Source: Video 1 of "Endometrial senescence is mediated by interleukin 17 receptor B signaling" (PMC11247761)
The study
The authors examine what the cytokine receptor IL17RB, which they had earlier proposed as a candidate marker of endometrial ageing, does in human endometrial epithelium. They use a cell line and 3D cultures grown from the endometrium of hysterectomy patients.

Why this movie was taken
It compares two cell populations from patient tissue (donor EM_9 according to the paper's table). Cells were sorted by flow cytometry as epithelial (CD9+/CD10−), then split by surface IL17RB. Each group was embedded separately in Matrigel at the same density (4,500 cells per 5 µl) in organoid expansion medium. Left panel: IL17RB(−)_control; right panel: IL17RB(+)_control. Here control appears to mean no added IL17B and no JNK inhibitor. Images are greyscale, apparently transmitted light, with no fluorescent marker shown. The printed clock runs from 0h00m to 168h00m (7 days); 85 frames implies about 2 h per frame. Scale bar 100 µm.

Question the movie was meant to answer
How do IL17RB(−) and IL17RB(+) cells behave over the first week in 3D culture, and do the two groups differ in organoid formation or growth?

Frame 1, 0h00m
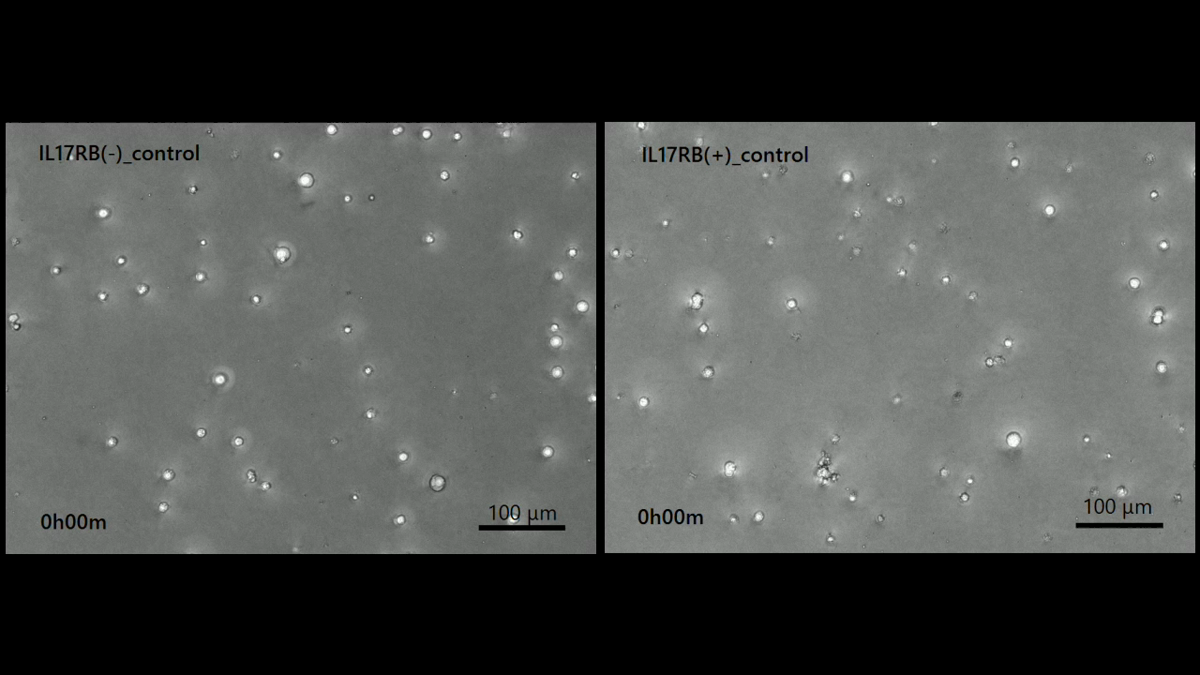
The endometrial epithelium lines the uterine cavity and its glands, and it regrows after each menstruation from cells that survive in the basal glands. Here that ability is tested one cell at a time. CD9+/CD10− epithelial cells, freed from their neighbours, sit in Matrigel, whose laminin and collagen IV stand in for basement membrane, while expansion medium supplies growth signals. In endometrial organoid cultures generally, a competent cell engages the matrix through integrins, survives loss of its neighbours, divides, polarises and encloses a lumen; many others die or stay single. IL17RB, with IL17RA, binds IL-17B and IL-25. No IL17B is thought to have been added, so the comparison tests whether cells carrying the receptor already differ in growth capacity, not how they respond to ligand.

At 0 h both populations are mostly separate, rounded, refractile cells, roughly 10–20 µm across, as expected after dissociation and sorting, when junctions and apical–basal polarity have been lost. Neither shows a lumen or an organoid. The IL17RB(+) field also holds a few doublets, a ragged cluster and small granular bodies, probably damaged cells, so not every later structure there need be clonal. Rounded shape alone cannot show which cells are viable or able to divide.

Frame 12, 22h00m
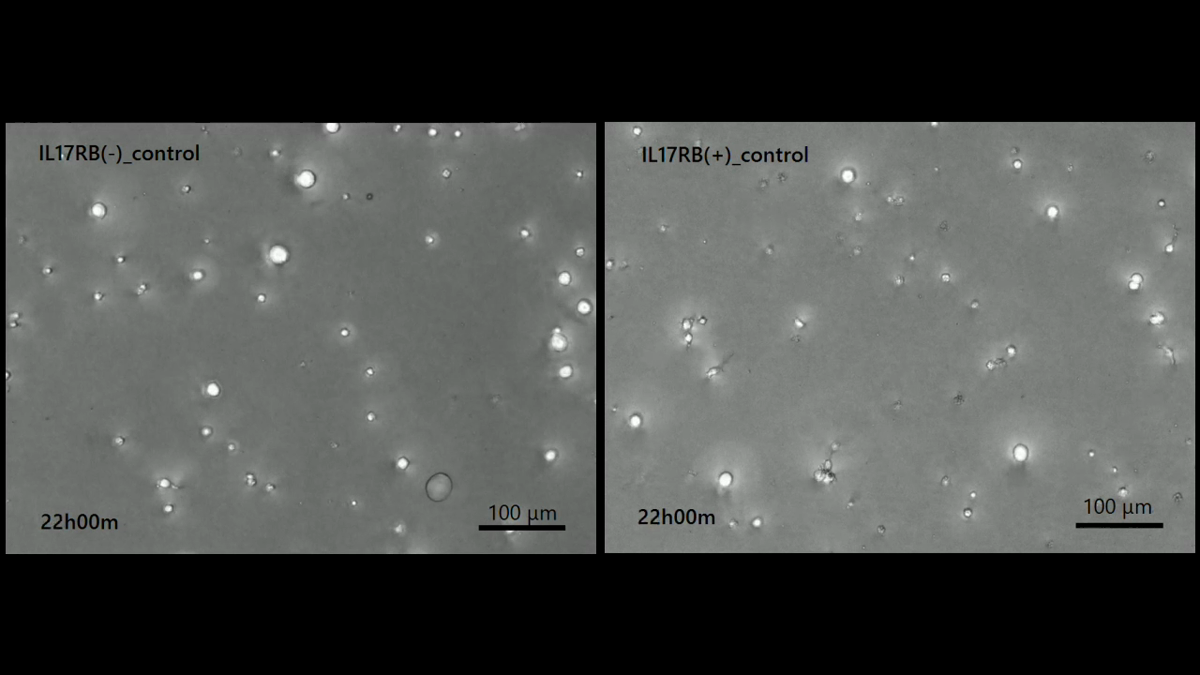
Over the first day the survivors recover from dissociation, the two populations begin to differ in shape, and the first probable divisions appear. Several IL17RB(+) cells become motile: a tight group loosens into three separate cells by 8 h, a round neighbour extends a long, thin process from about 12 h, changing its direction by 18 h, and a cell at the field edge does the same from 14 h. Such protrusions are probably actin-driven and pull on the matrix through integrins. They could reflect an exploratory, wound-repair-like state, or a few stromal cells that escaped sorting.

Elsewhere, cells probably divide and their daughters stay together: a round IL17RB(−) cell is two-lobed at 18 h and compact again by 20 h, and an IL17RB(+) cell becomes a doublet at 22 h. Most IL17RB(−) cells stay round, though one or two also show short processes, and several look larger and brighter, which may be growth or partly a focus shift. One IL17RB(−) cell, about 19 µm across at 0 h, loses refractility by 4 h and balloons to roughly 30 µm, more likely osmotic swelling of a dying cell than a lumen. No organoid is evident yet, and neither group clearly leads in growth.

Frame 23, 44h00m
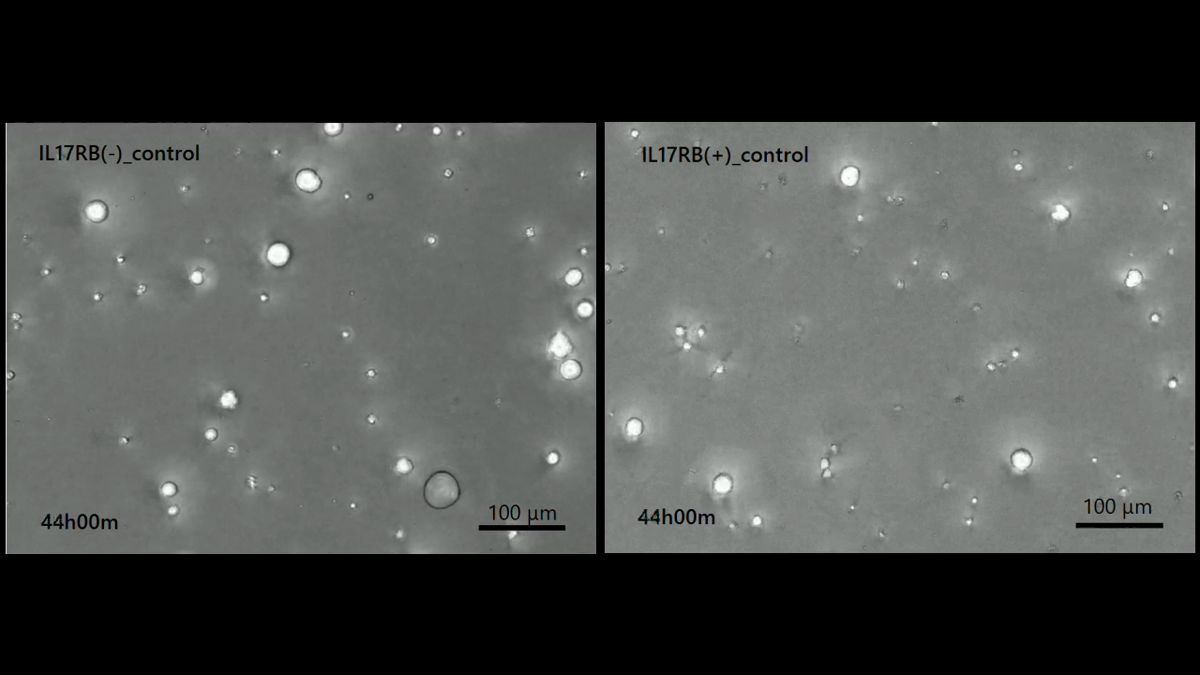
A subset of cells in both populations has begun building small multicellular colonies, while many neighbours stay at single-cell size. In IL17RB(−), a round body in the group at the field edge turns two-lobed by 26 h and is compact again by 30 h, as expected if daughters divide and then pull together through E-cadherin junctions. Another turns lobed at 40 h while drifting about 20 µm. Several bodies reach 25–30 µm or more, and two growing neighbours now nearly touch, so merging could blur clonality.

IL17RB(+) also has growing bodies; one is lobed from about 30 h, and the doublet compacts. Its protrusive cells, by contrast, remain small and separate, so motility has not led to growth. One loses refractility by about 30 h, probably dying or leaving focus. About a dozen IL17RB(−) bodies are enlarging against about six IL17RB(+) ones, from similar numbers of starting cells, so a growth difference is already emerging in this field.

The IL17RB(−) balloon expands steadily to about 40 µm, making simple swelling of a dying cell less certain; active fluid transport into a cyst is possible.

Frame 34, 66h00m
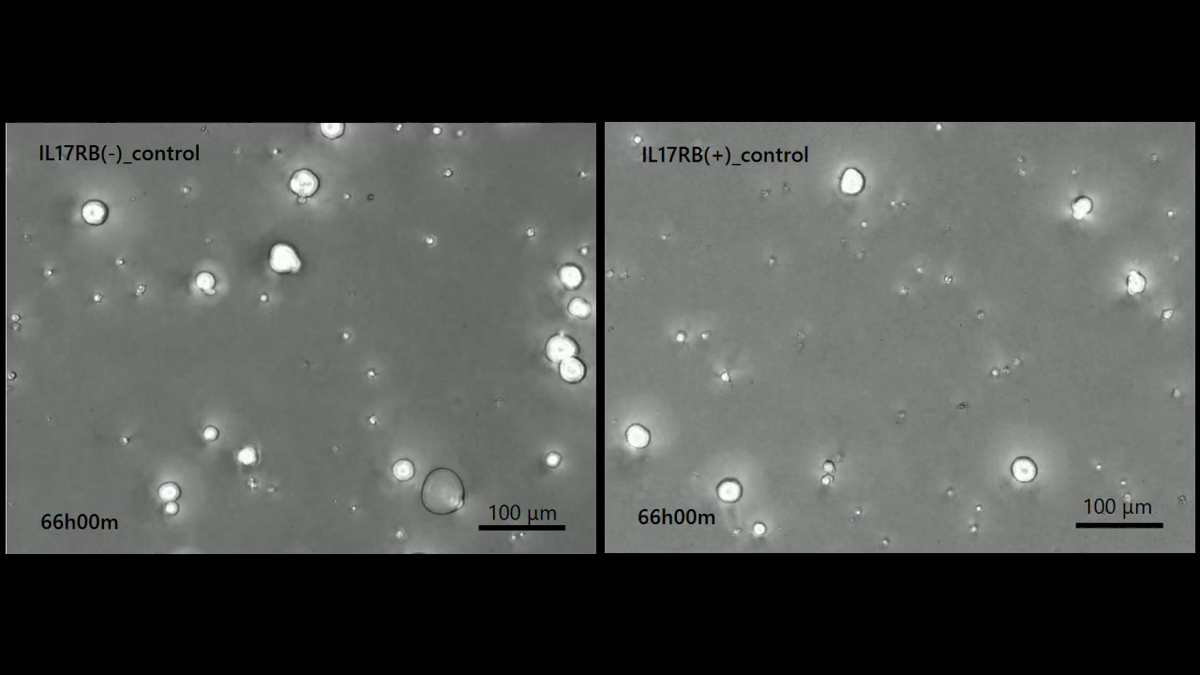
Colonies in both populations keep growing and reshaping through day three, but without a clear hollow lumen. Their irregular outlines come and go, as expected if divisions and contractile rearrangements push cells out before junctional tension rounds the group. In IL17RB(−), the body beside the balloon becomes a smooth sphere by 52 h, and a larger one bulges at 66 h. Concentric rings appear in several spheres, but refraction could produce them without a lumen.

A lobed IL17RB(−) body travels about 70 µm, stretching near 52 h and compacting by 62 h. Its static neighbours rule out gel drift; coordinated traction on the matrix is likely. One IL17RB(+) body also moves, roughly 25–30 µm after allowing for field drift, so larger bodies too can migrate. Meanwhile one of the three loosened IL17RB(+) cells disappears by 52 h and others dim, suggesting death or focus loss.

The balloon reaches about 50 µm, its interior clear and without a visible epithelial wall. One small bright body now sits against its rim, perhaps the condensed remains of a single cell, which favours a swollen dying cell over a cyst. IL17RB(−) still has roughly twice as many enlarged bodies, though in a single field.

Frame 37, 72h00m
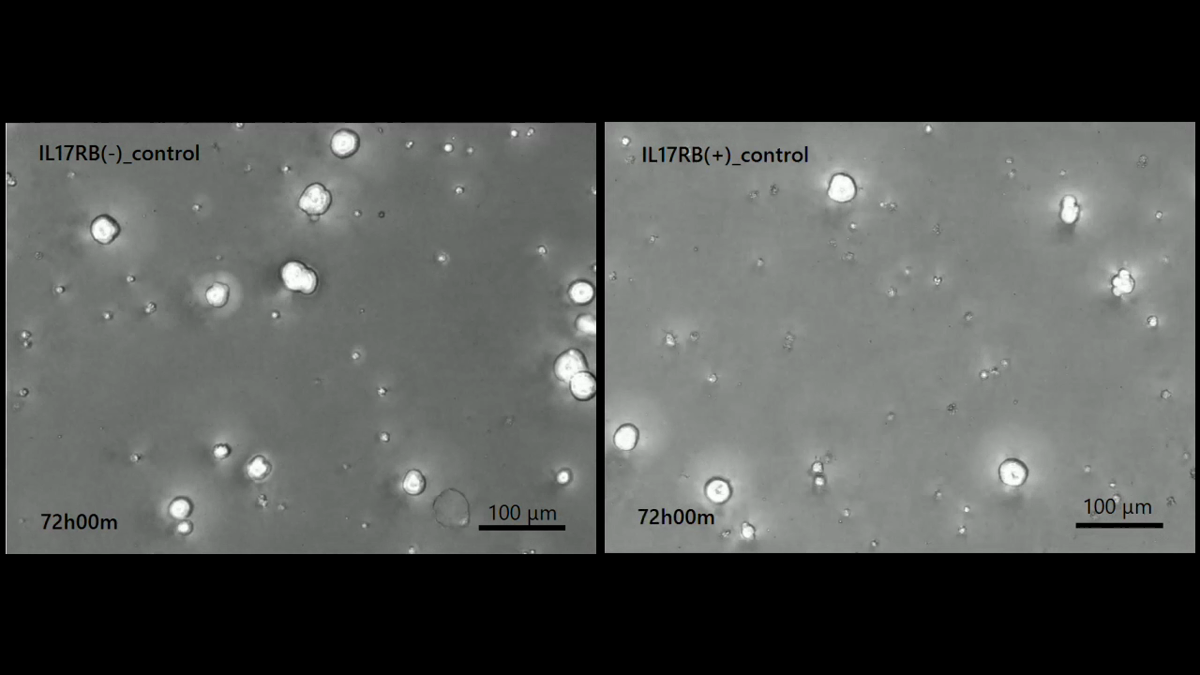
The clear IL17RB(−) balloon, which had swollen for almost three days, now fails. It is still full at 70 h, about 52 µm across, but by 72 h it is about 42 µm, faint and slightly crumpled, as expected if its boundary leaked and lost the osmotic gradient holding it taut. No cellular wall is revealed, only the small bright body on its rim, which favours a swollen dying cell, although an epithelial cyst can also rupture. Both fields jump by different amounts in the same 2 h, so a medium change or handling may have triggered the collapse.

Solid colonies keep remodelling. One IL17RB(+) body opens into a cluster of about four rounded cells by 70 h and another elongates into lobes, probably through division with junctions still loose. The largest freestanding IL17RB(−) colony, which has stayed in place, becomes two-lobed. The migrating one opens into a knobbly cluster, with little net travel once the jump is allowed for. In the touching IL17RB(−) pair, bulges at 68 h largely round up by 70 h, and the boundary persists, so they have not merged. Neither population has a clear lumen yet.

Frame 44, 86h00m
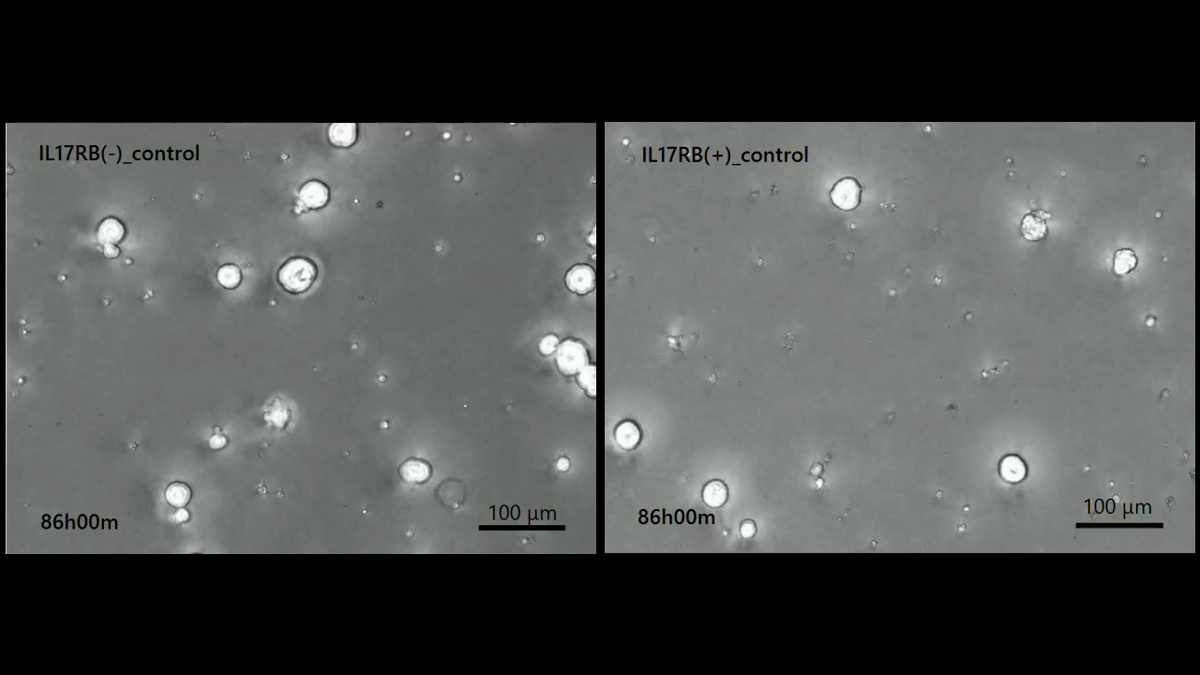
Colonies in both populations repeatedly loosen, move and re-compact, so migration and cohesion are still competing. The large two-lobed IL17RB(−) colony rounds up by 76–80 h without leaving its place and grows to about 45 µm, as expected if junctional tension draws the lobes together. Its interior turns uneven with dark clefts by 86 h, perhaps the first cavities, though cell rearrangement or refraction could look the same.

The migrating IL17RB(−) cluster, which had moved across the gel on day three, becomes ragged at 76 h, partly regroups, then travels roughly 65 µm past static neighbours, fastest after 82 h. Such repeated, directed travel makes simple disintegration unlikely and suggests that a motile state persists in the same colony for days. A third colony pinches out a small rounded lobe that stays attached. At the field edge, a small body appears to slip around the large pair, stretching at 84 h.

One IL17RB(+) body likewise turns granular and moves about 40 µm, mostly after 80 h, while the four-cell cluster compacts; its larger spheres barely change. The collapsed IL17RB(−) balloon shrinks further, to about 33 µm, without revealing cells, again favouring a dead cell's remnant.

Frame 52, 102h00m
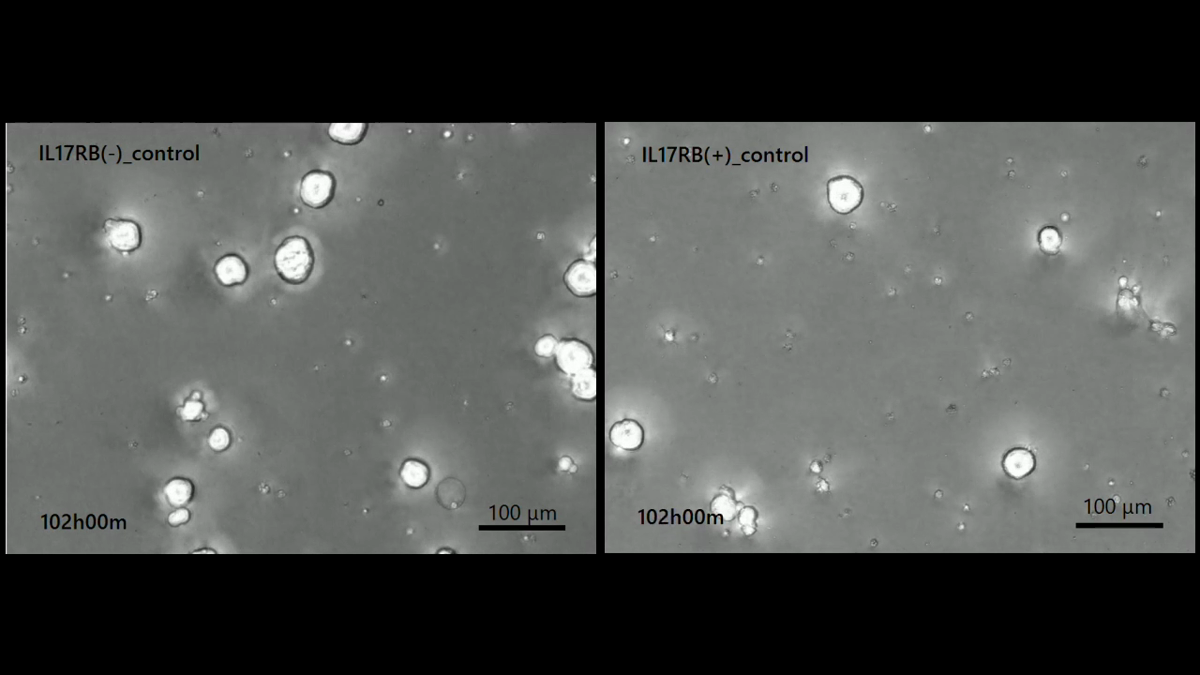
Colony cells keep switching between holding together and pulling apart, and in this interval an IL17RB(+) colony loosens most. Its former four-cell cluster becomes ragged by 96 h and spreads into small bodies by 102 h, with a second group forming where a single cell had sat. Weakened junctions with outward migration could explain this, but so could partial death. The other granular IL17RB(+) body instead re-compacts into a small sphere by 100 h. A third elongates toward its lower neighbour and touches it by 102 h, so clonality there is now in doubt.

The travelling IL17RB(−) cluster covers almost 100 µm, mostly by 96 h, passing a static colony without fusing, then slows and becomes knobbly. The largest IL17RB(−) colony bulges to roughly 60 µm at 94–96 h, then becomes a smoother ovoid; its clefts shift, favouring cell rearrangement over a stable lumen. Another's attached lobe is no longer distinct by 92 h, probably reabsorbed.

IL17RB(−) still has more large, cohesive colonies in view.

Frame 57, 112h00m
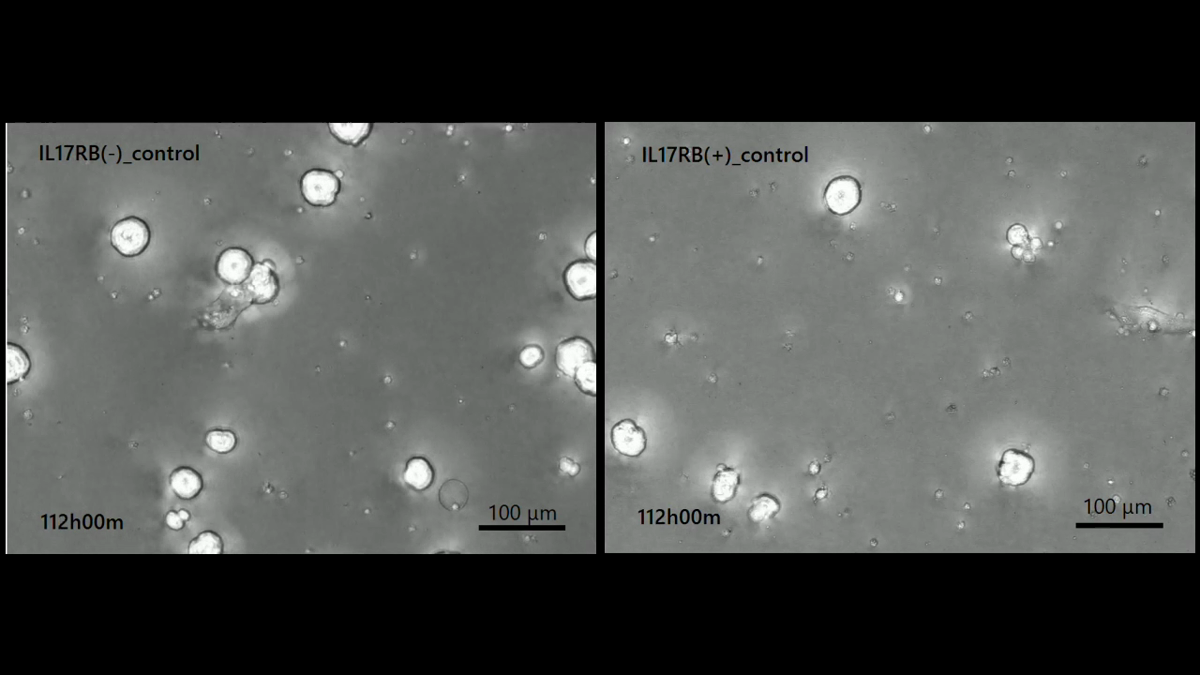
Two IL17RB(−) colonies now actively join up. The largest creeps toward its rounded neighbour, roughens by 108 h and touches it by 110 h. Meanwhile the travelling cluster, a rosette of rounded cells at 106–108 h, points a process toward the large colony, which sends a thin one back. By 112 h the cluster has left its place, and a flattened, granular sheet of cells adjoins the two colonies. Mutual traction through the strained matrix could guide this, as between mammary acini in collagen; the flattening suggests adhesive spreading, perhaps on the dish floor. This join is probably polyclonal.

The dispersed IL17RB(+) group likewise flattens with long, thin processes from 104 h, which weakens my earlier suggestion of partial death. Another IL17RB(+) sphere reopens into several small bodies from 106 h, a larger one sprouts lobes at 110 h, and the touching pair separates without fusing.

One IL17RB(−) colony instead smooths into a roughly 45 µm sphere, still without a clear lumen. Spreading and loosening therefore occur in both populations.

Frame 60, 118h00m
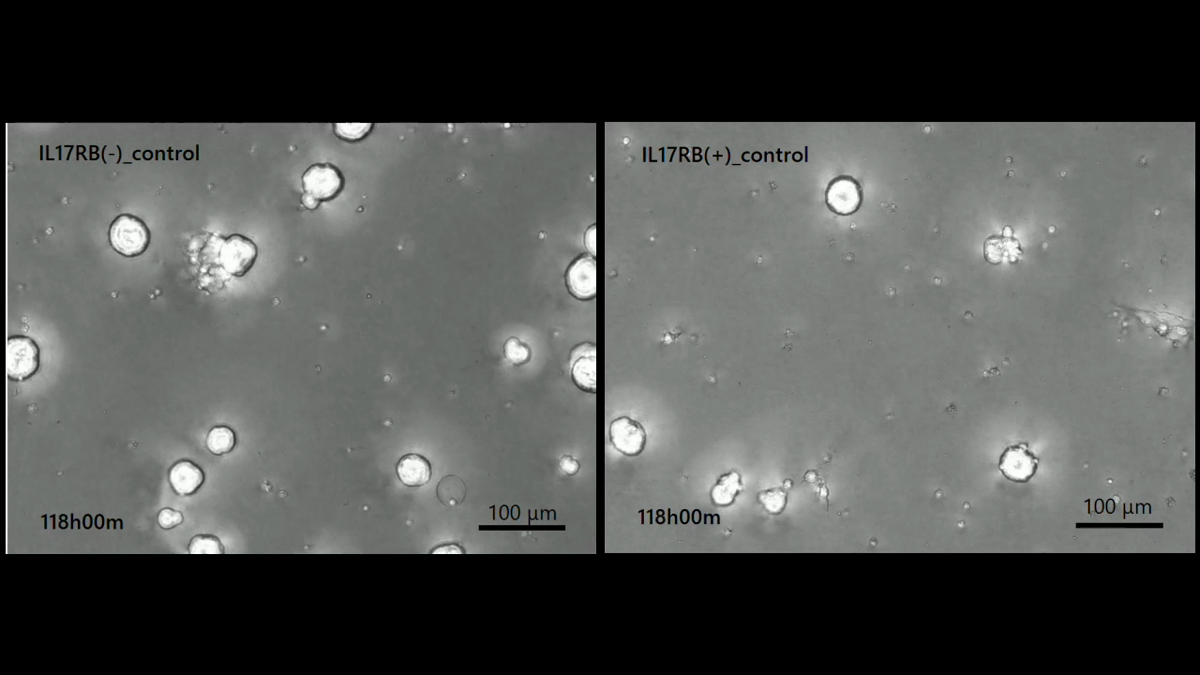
The largest IL17RB(−) colony and the travelling cluster appear to merge into one loose mass, while their rounded neighbour stays out of it. The rounded colony keeps its place and its smooth outline, about 45 µm across. The large colony, pressed against its far side at 112–114 h, is no longer there by 116–118 h; instead a broad fan of small rounded cells lies along the near side, replacing the flattened sheet. The fan looks too large for the travelling cluster alone, so it probably holds cells of both and is polyclonal, although overlap in depth could hide some. Colonies that have already loosened may mix easily because their junctions are open, whereas a closed sphere offers only its basal surface. In Matrigel cultures of chicken intestinal organoids, migrating organoids collide and fuse, and a ROCK inhibitor prevents the fusion (PMC6514079), so actomyosin contraction could take part here. The rounding may be retraction with weak junctions; blebbing death is also possible.

The spread IL17RB(+) group at the field edge likewise turns into small rounded bodies from 116 h, so the flattening is reversible in both populations. Another IL17RB(+) cluster regathers into a knobbly mass by 118 h, and the lower pair meets near 114 h but separates again.

A second IL17RB(−) colony pushes out a small attached lobe, and neither group shows a clear lumen.

